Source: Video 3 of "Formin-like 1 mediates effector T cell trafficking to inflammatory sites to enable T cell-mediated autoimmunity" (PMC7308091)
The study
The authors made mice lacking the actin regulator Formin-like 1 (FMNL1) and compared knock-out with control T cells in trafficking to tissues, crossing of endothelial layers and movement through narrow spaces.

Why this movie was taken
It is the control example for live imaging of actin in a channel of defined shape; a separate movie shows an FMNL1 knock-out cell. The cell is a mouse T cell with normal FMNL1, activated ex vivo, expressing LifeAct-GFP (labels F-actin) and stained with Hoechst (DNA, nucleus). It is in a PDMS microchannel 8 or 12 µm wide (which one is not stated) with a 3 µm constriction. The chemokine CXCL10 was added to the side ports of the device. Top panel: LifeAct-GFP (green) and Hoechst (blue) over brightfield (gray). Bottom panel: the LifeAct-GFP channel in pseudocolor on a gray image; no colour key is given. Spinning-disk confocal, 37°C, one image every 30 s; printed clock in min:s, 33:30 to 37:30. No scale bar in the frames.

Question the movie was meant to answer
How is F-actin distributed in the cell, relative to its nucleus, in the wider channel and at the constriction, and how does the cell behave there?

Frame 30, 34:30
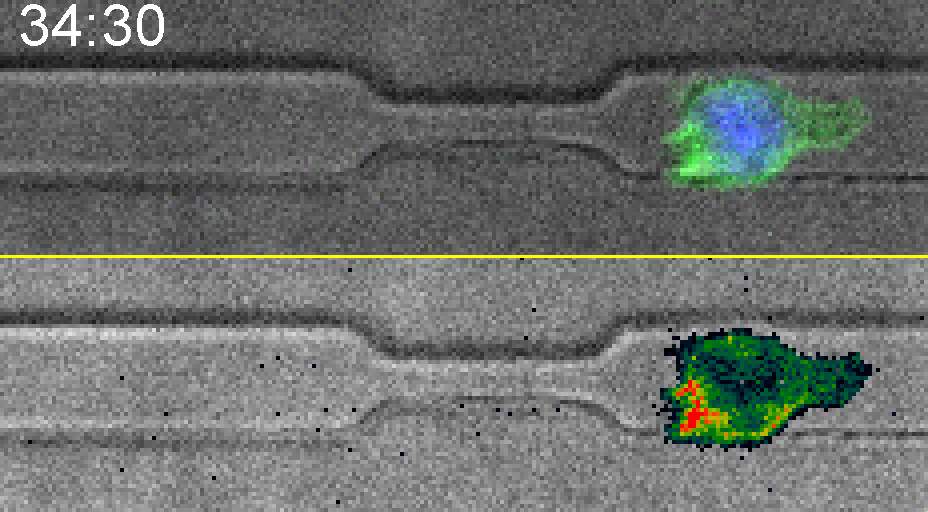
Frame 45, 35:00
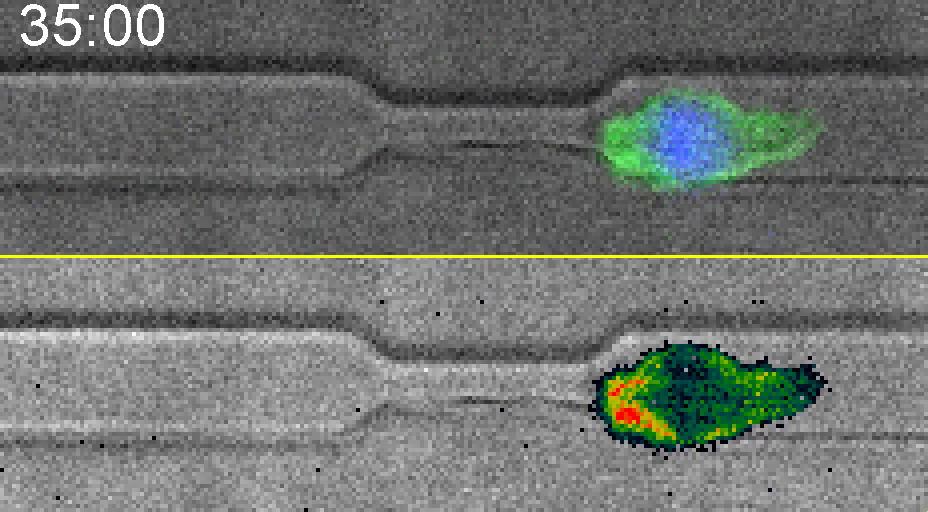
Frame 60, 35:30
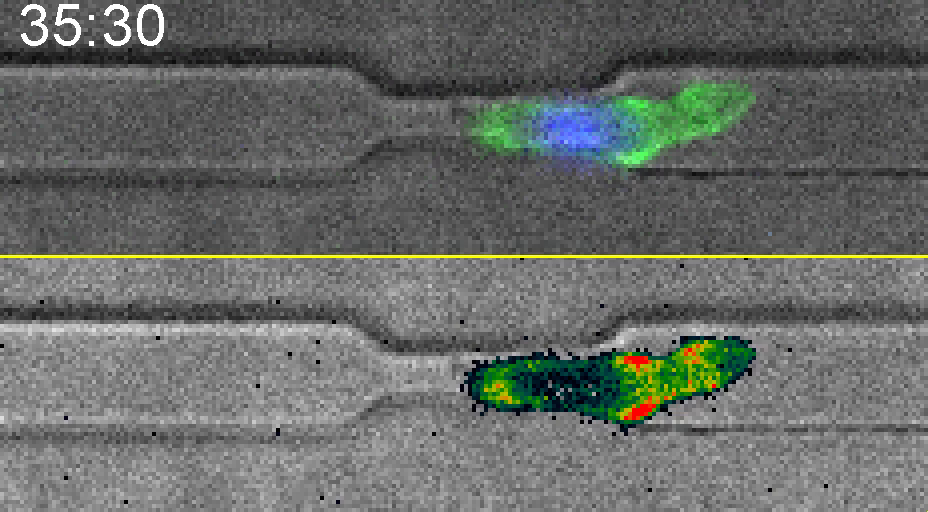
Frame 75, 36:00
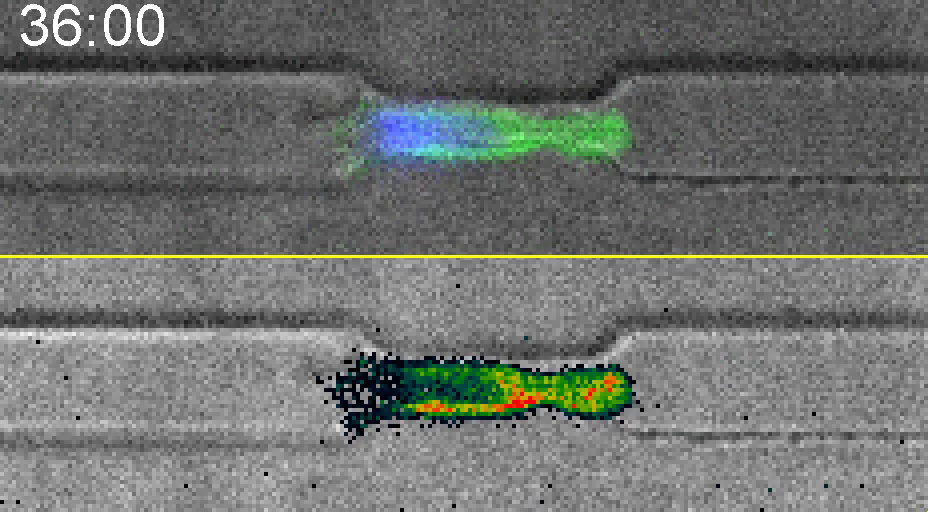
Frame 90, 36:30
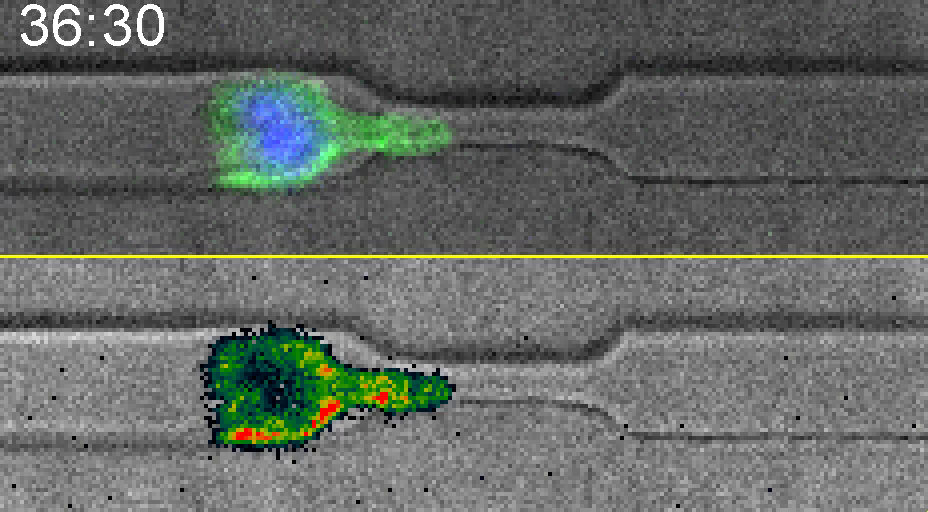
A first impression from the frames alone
The front-to-rear F-actin switch may be the nucleus passing a wall-held actin network that hardly moves. Seen: the dense LifeAct band ahead of the nucleus at 35:00 sits at the funnel mouth. At 35:30 the two bright patches behind the nucleus are at almost the same place in the channel, by eye about 0.1 channel width apart, while the nucleus advanced about 0.9. In the next step the small front patch of 35:30 and the bright waist behind the nucleus at 36:00 also nearly coincide in the channel, and the shoulder patches may become the uropod core after only a small shift. In the wide channel (34:00 to 34:30) the front patch instead moved with the cell. Established: actin networks coupled to walls can stay nearly still while the cell advances, giving traction. Inference: rear enrichment could be front-made actin left braced against the walls and overtaken by the nucleus, not actin newly built behind it. This qualifies my earlier note that the rear actin moved with the cell, since patch identity cannot be followed across 30 s.

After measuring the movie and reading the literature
Actin at the mouth passed by the nucleus
In 1 of 7 measured steps of one T cell, bright actin stayed at the mouth of a narrow gap while the nucleus moved past it, but that place was empty 30 seconds later, so whether wall-held front actin feeds the known build-up behind the nucleus remains untested.

What cannot be tested comes first: whether the actin behind the nucleus is the same material that was ahead of it. That needs marked actin or 1-2 s imaging. There is one control cell, one passage, 30 s steps and no volume marker.

A T cell squeezing through a gap must bring its nucleus past the narrowest point. The paper reports F-actin enrichment behind the nucleus and credits FMNL1-dependent polymerization. The first reader asked whether some was front actin held by the walls and passed by the nucleus.

The key coincidence is real, in 1 of 7 measured steps. In channel coordinates the front band at 35:00 is at x=632; at 35:30 two patches behind the nucleus are at 637 and 641, while the nucleus moved 105 px. At four thresholds bright overlap at zero shift is 0.24-0.25, more than in the nuclear, front-edge or rear-edge frame; the other six steps give 0-0.05. This counts against my own preferred reading. Drift is about 1 px.

The match is partial. The lower shoulder overlaps the old band by 55-63%, the upper by 1-38% depending on threshold, and LifeAct at the upper site rose 57 to 110. About 8% of arbitrary offsets do as well, and the step was picked by eye.

The second step fails. At 36:00 the rear edge is at 633, so the shoulder site is empty; zero-shift overlap is 0.03. At 36:30 and 37:00 patches lie behind the nucleus beyond the gap. "A network that hardly moves" holds for at most about one frame interval.

In the one knock-out cell, none of 7 large steps matches at zero shift (0-0.14), and the front patch rides through the mouth. Slow steps do show static overlap (median 0.34), so the measure works. That nucleus never passes, so this is only a partial test.

Stationary wall actin in channels is known in Dictyostelium (mean life about 10 s) and, as cited there, neutrophils. Dendritic cells build actin around the nucleus in constrictions even without adhesion. The paper's figure omits 35:00.

I favour remodelling around the lodging nucleus (about 50%, inferred), with passive redistribution next; total LifeAct does not rise. An overtaken component in this cell stays possible (17% for the novel reading). The useful caution is limited: in this cell a rise in back/front ratio does not by itself show polymerization behind the nucleus.

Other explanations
1. Wall-held front actin overtaken by the nucleus: about 22% for a substantial share of the 35:30 shoulders; under 5% as an account of the whole sequence. FOR: 1 of 7 steps matches at all thresholds; LifeAct share in x=600-665 is 39.5% then 35.3%; stationary wall actin is known elsewhere. AGAINST: site vacated by 36:00; 6 of 7 steps do not match; 28% of LifeAct is ahead of the nucleus at 35:30, where a wholly static network gives 0%; 0 of 7 large KO steps match.
2. Passive redistribution and geometry (about 25%, may add to the others): the nucleus plugs the gap, cytoplasm stays behind, thick corners look bright. FOR: total nearly constant; area share ahead also falls, 0.45 to 0.38; no volume marker. AGAINST: back/front mean intensity rises 0.79 to 1.60 and the shoulders are focal, though thickness can raise intensity too.
3. Display or drift artefact (under 3%): drift about 1 px, slight saturation, both panels agree.

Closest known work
NEAREST: PMC4262208 (opened): Dictyostelium in 10 µm channels have wall-attached actin foci stationary relative to the wall while the cell moves, mean life about 10 s; cites neutrophil FRAP work with a stationary wall-adherent network. Same: mechanism and channel setting. Differs: cell type, straight channel, no nuclear passage in the passages read; a 10 s life would not bridge 30 s. Left as new: only the possibility that a nucleus passing such actin contributes to rear enrichment in a T cell, untested here.
PMC4796365 (opened): dendritic cells gather Arp2/3 actin around the nucleus in constrictions, also in non-adhesive channels. Same: constriction, LifeAct, nucleus. Differs: cell type, attributed to nucleation.
PMC12307229 (opened): leukocyte central actin pool between front and nucleus under compression. Same: actin ahead of the nucleus under confinement. Differs: mainly dendritic cells under agarose, forms without talin, not followed to behind the nucleus in the passages read.
PMC11486666 (opened): same group's follow-up, restates rapid polymerization directly behind the nucleus.
PMC5725580 (opened): LFA-1 slows retrograde flow in migrating T cells, so coupling to a surface is plausible.

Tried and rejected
Whole-profile alignment in step 1 is mixed: column sums fit best at 17 px, column means at 112 px, near the nuclear 105 px. A wholly static model is rejected (0% predicted ahead of the nucleus, 28% seen) and so is a strictly riding one (51% predicted). The 35:30 front patch as sole source of the 36:00 waist is not supported: LifeAct share in x=470-545 rises 20.8% to 31.9%. Added on review: overlap in four frames of reference at four thresholds, and the same in KO. This went against my preferred reading in step 1 (channel frame best at every threshold) and against the rival elsewhere. Slow KO steps (nucleus under 15 px, n=20) give median zero-shift overlap 0.34, so the measure detects static bright actin when present. KO near-wall patch (x=519-533, 26:30-28:00) stays near the mouth, but the nucleus barely moves, so it does not discriminate.

